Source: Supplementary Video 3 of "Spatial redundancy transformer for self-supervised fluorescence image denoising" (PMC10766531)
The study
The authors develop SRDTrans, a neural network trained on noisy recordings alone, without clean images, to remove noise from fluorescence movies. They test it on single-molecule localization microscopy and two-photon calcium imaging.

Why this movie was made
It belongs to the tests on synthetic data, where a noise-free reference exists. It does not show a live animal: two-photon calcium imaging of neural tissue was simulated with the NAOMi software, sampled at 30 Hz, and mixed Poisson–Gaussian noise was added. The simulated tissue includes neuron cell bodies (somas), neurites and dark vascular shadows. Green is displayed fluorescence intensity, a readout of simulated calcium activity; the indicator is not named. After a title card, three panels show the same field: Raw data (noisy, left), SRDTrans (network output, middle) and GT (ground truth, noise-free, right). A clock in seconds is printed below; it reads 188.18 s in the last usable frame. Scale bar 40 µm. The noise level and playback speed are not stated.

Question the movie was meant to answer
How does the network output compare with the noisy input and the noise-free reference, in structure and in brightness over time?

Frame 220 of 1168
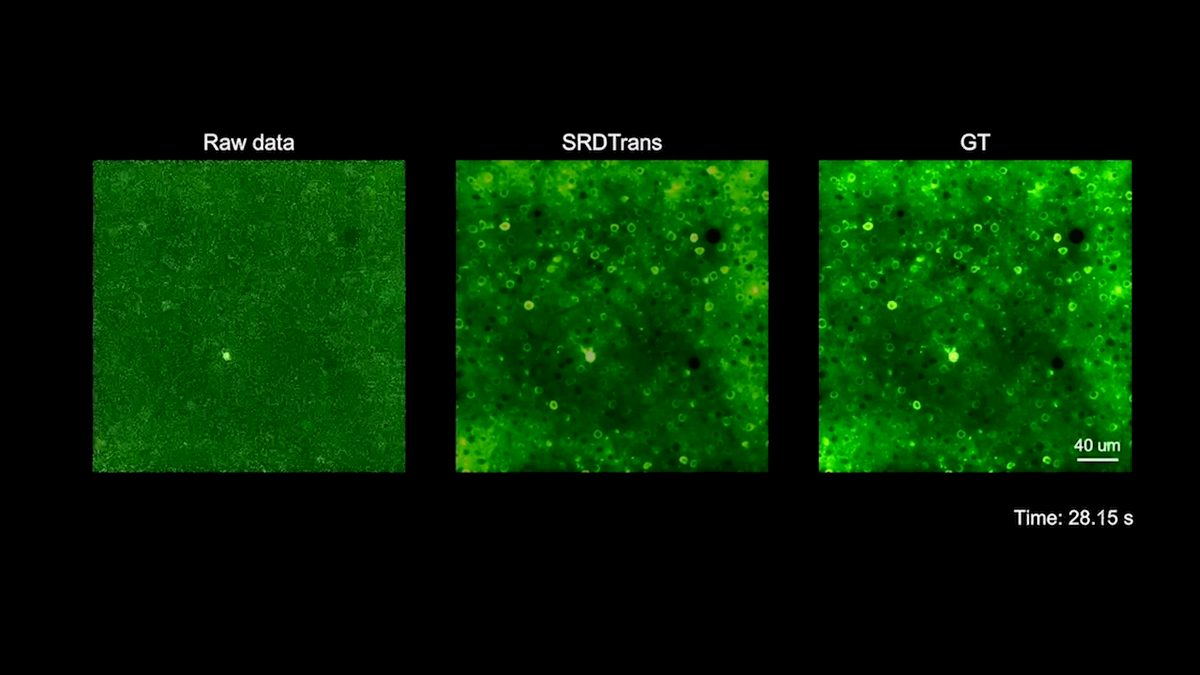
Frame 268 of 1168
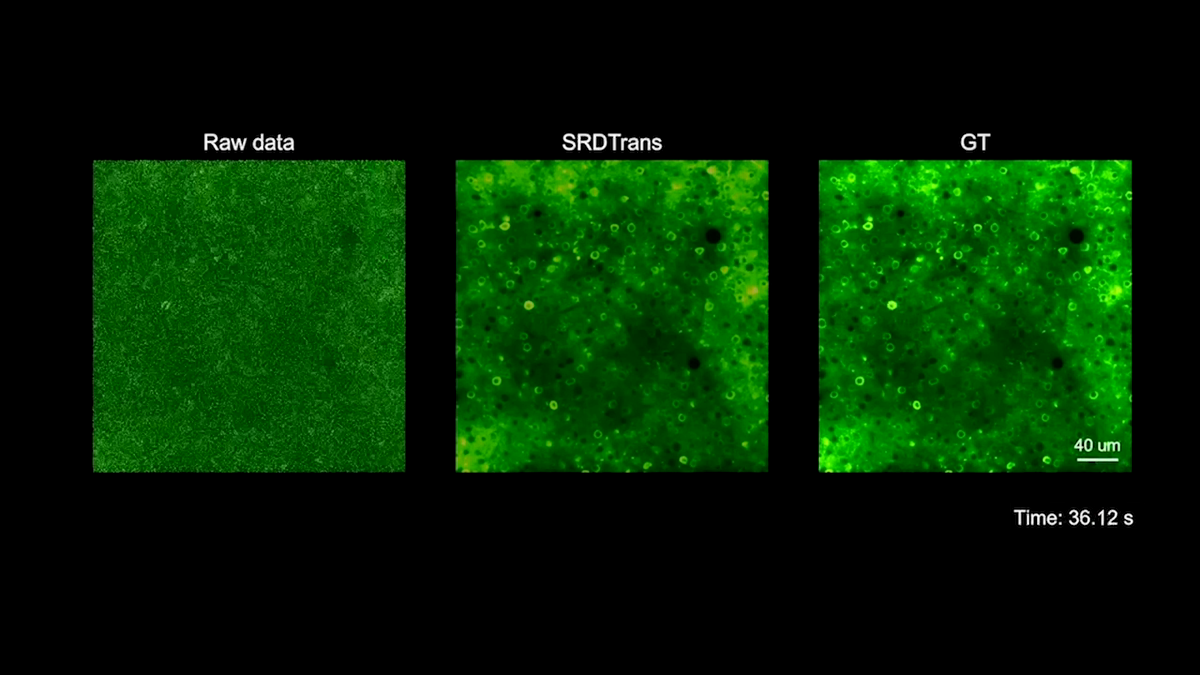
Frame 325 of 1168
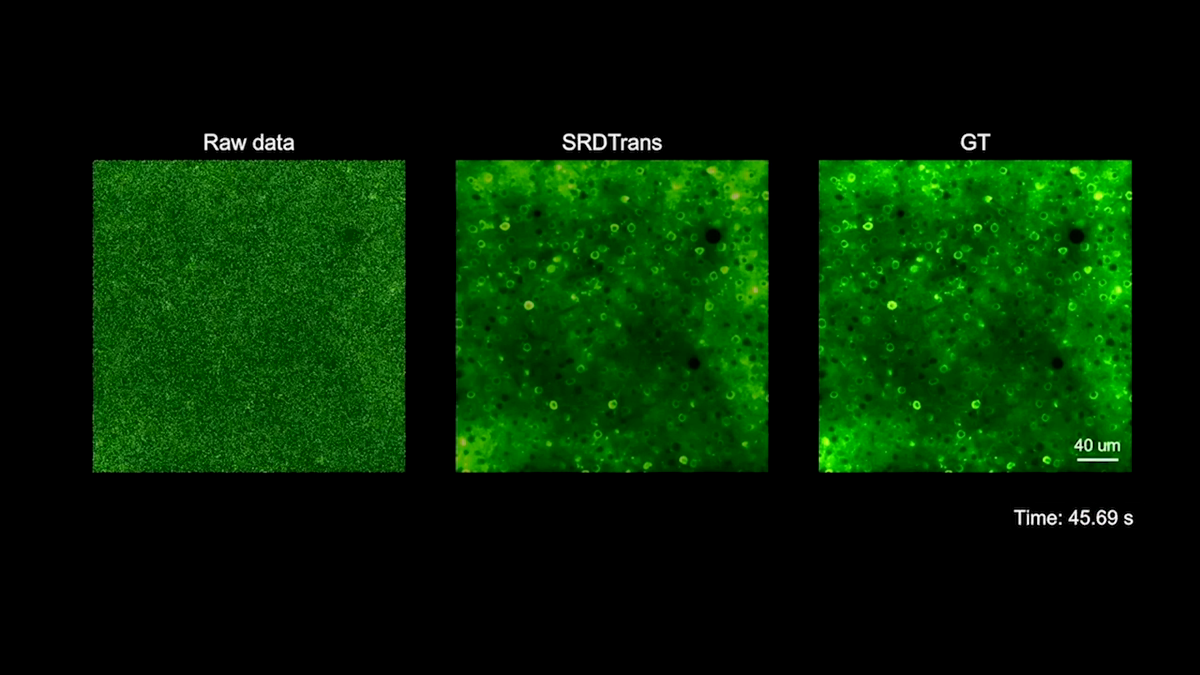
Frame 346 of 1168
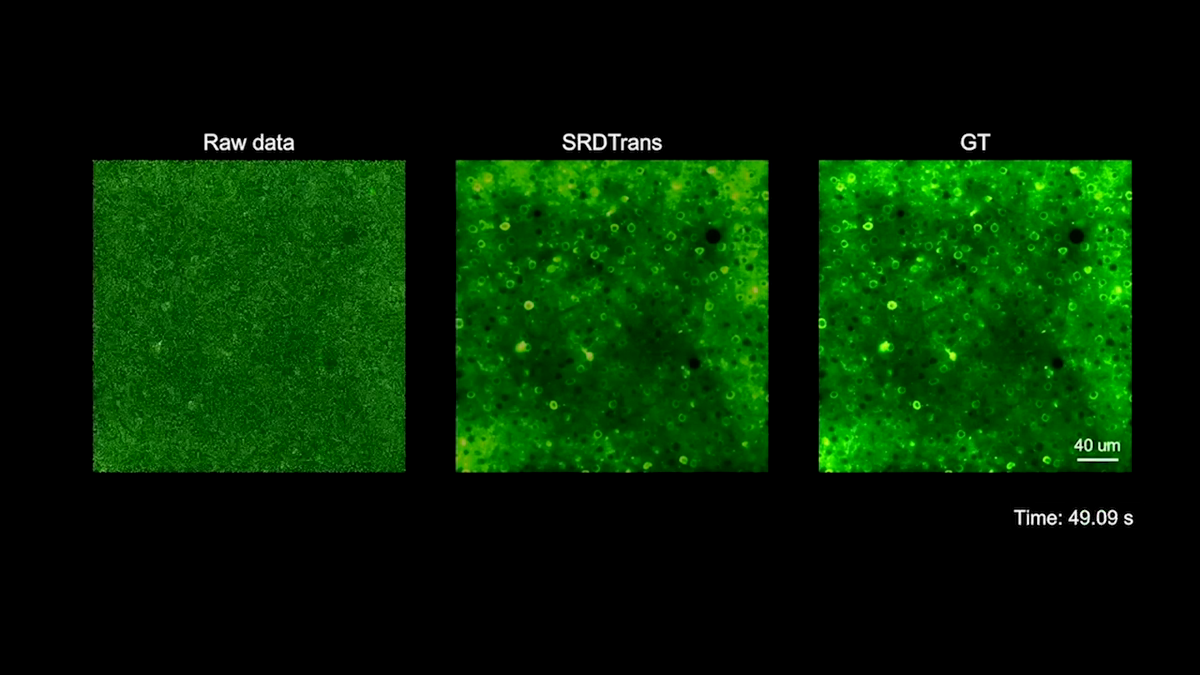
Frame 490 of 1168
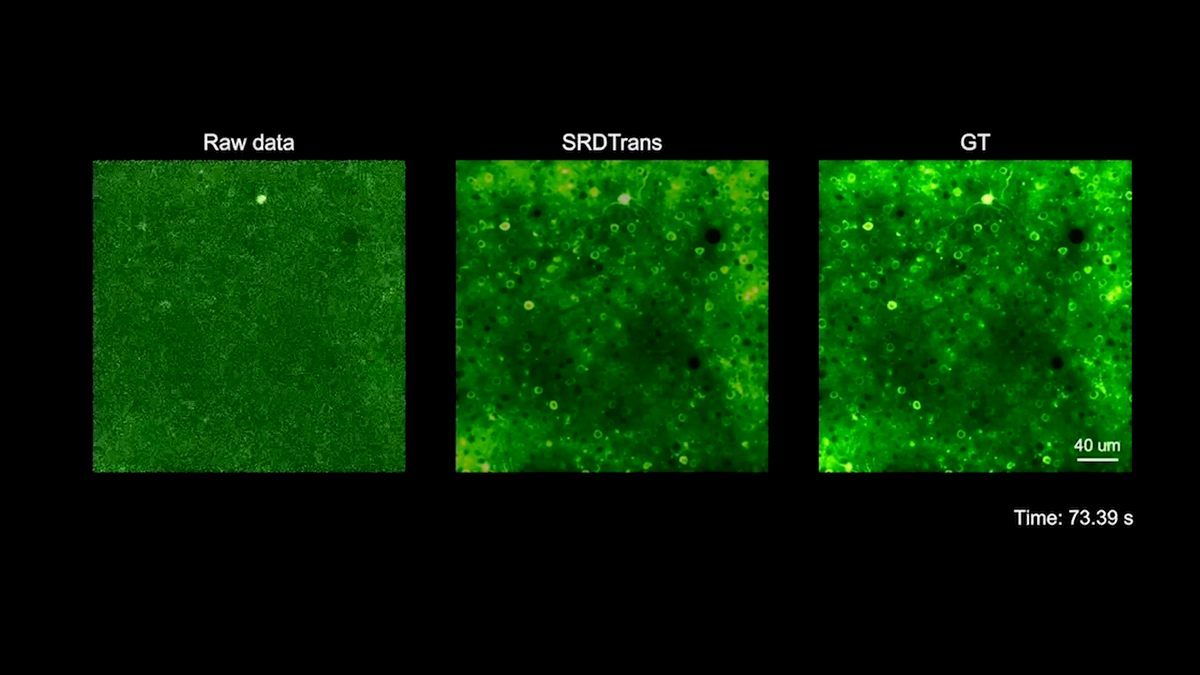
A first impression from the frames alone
Some modelled neurons burst like private clocks while a close neighbour does not. Seen: the branched top neuron peaks near 40.8, 74.9, 111.7, 149.2 and 186.0 s, so its intervals are about 34, 37, 37.5 and 37 s. The lower-middle soma returns about every 43 s, and the central and vessel-side somas about every 16 s. The compact top soma is bright in views near 11.2, 46.8, 72, 98 and 140 s, with clearly less even intervals. The summary finds about a fifth of the cells with enough bursts far more regular than random timing. Known: independent random firing gives widely scattered intervals, and a self-exciting network alone would not be expected to set a fixed interval per cell. Inference: the simulated firing probably includes a slow recovery or self-inhibition term with a cell-specific time constant, which sets the interval after each burst. Slow drift between two such clocks explains the apparent pairing of the central and vessel-side cells without a connection. A denoiser tested on such data sees unusually stereotyped events, which may not represent cortex.

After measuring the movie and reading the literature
A few simulated neurons burst like clocks
In the computer-made brain movie used to test a denoiser, about 6 of 110 model neurons flash at nearly fixed intervals of their own, between 16 and 42 seconds, while most flash irregularly, probably because the simulator's firing rule includes a slow recovery after each burst.

The tissue in this movie is simulated, so what can be learned concerns the simulator's firing rule, not cortex. The tests that would settle the cause, on spike trains and simulator parameters, could not be run, and a check of whether bigger bursts lead to longer waits gave no consistent support.

What is seen is a small group of clock-like cells. In the noise-free panel the branched top cell begins a burst every 34 to 37.5 s, the lower-middle soma every 41.5 to 43.6 s and the vessel-side soma every 15 to 18 s, with variation of 2 to 5%. No large bursts are hidden between these, and the other two panels give nearly the same onsets. The central soma is looser (CV 0.13). With two further cells, 6 of 110 remain significant whatever threshold or dead time is used; three of them rest on only 3 to 5 intervals.

Several details weaken. The 'fifth of cells' is the uncorrected count, 25 of 110. The compact neighbour has bursts the reader missed, though it stays uneven, and it is probably about 50 µm away rather than 28, because the movie's bar disagrees with Methods and Supplementary Fig. 4. Most cells are irregular, median variation 0.48.

In Video 1, a different-looking simulated field, 8 of 141 cells are comparably regular under every null tried, with intervals such as 20, 26, 61 and 68 s. Timing errors accumulate over successive bursts in most of the eight cells examined, but nearly saturate in one and fall back in two. There is no common beat in Video 3 and the central and vessel-side cells drift apart, yet small groups fire together in both movies, so 'private clock' is too strong for some cells.

A slow recovery after each burst is the most plausible cause, by inference. A toy self-exciting model became more regular with slow self-inhibition, but not as regular as these cells. A shared recovery time with different drive would look the same as cell-specific time constants. NAOMi is described elsewhere as a bursting Hawkes network; its own paper was unavailable.

The source text found says nothing of firing statistics, but Fig. 4g plots evenly spaced events in some traces. The nearest opened work, PMC3795681, already shows that slow adaptation makes bursts regular under strong drive and random under weak drive. What is left is a modest caution about two simulated recordings; any contrast with real cortex or effect on denoising is untested.

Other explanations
1) Chance among many cells: rejected for 6 cells in all nine settings; <3%.
2) Display or encoding artefact, repeated clip: intervals differ between cells, no duplicate frames, same onsets in three panels, repeated in another movie; <2%.
3) A network rhythm. Against: pooled onsets in Video 3 show no period above the null maximum (10.8 against 95% limit 13.7); five of six regular cells are not locked to the population (p 0.50-0.83). For: the sixth, 30.9 s, gives p=0.017 uncorrected; synchrony is above chance (onset variance 0.38 against a 99% null of 0.31; mean far-pair r 0.0065 against null maximum 0.0032); a small co-active group (r 0.57-0.73) fires near 63, 90 and 113 s; Video 1 has far pairs with r 0.5-0.8 and population spectral peaks above the null. 10% as the main cause; 'private' is too strong for some cells.
4) One shared recovery time with cell-specific drive or connectivity: not excluded, 40%, the preferred form of the general explanation.
5) Periodic events scripted by the authors: no text found; drift and accumulating jitter argue against it; 5%.

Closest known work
Nearest opened: PMC3795681: networks with slow cellular adaptation burst almost periodically (CV near 0) when excitability is strong and nearly randomly (CV near 1) when weak. Same: fatigue-set intervals with regular and irregular modes. Differs: whole-network bursts in cultures and models, not single cells in a benchmark simulator. PMC8699247 FARCI (opened): same simulator, Hawkes small-world network with correlated bursting; no interval regularity in the passages read. PMC9931589 DeepCAD-RT (opened): NAOMi data, said to resemble real data closely, mostly default parameters. PMC5808224 (abstract only): adaptive neurons and periodic network bursts. PMC8217135 (id recalled as the NAOMi paper): unavailable, so the regularity may be documented there. Left as new: only the count of clock-like cells in two of this paper's simulations.

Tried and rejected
Common population period in Video 3 (none significant). Locking of regular cells to the population (one of six at uncorrected p=0.017). Burst size setting the next interval: inconsistent in Video 3, confounded by sampling in Video 1. Brighter cells more regular: weak, rho -0.19, p 0.04. Real-cortex control in Video 5: rotating view, not measurable. The Video 1 total of 44-45 FDR cells is not used: it falls to 29 and 23 with longer dead times, so many are merely refractory.

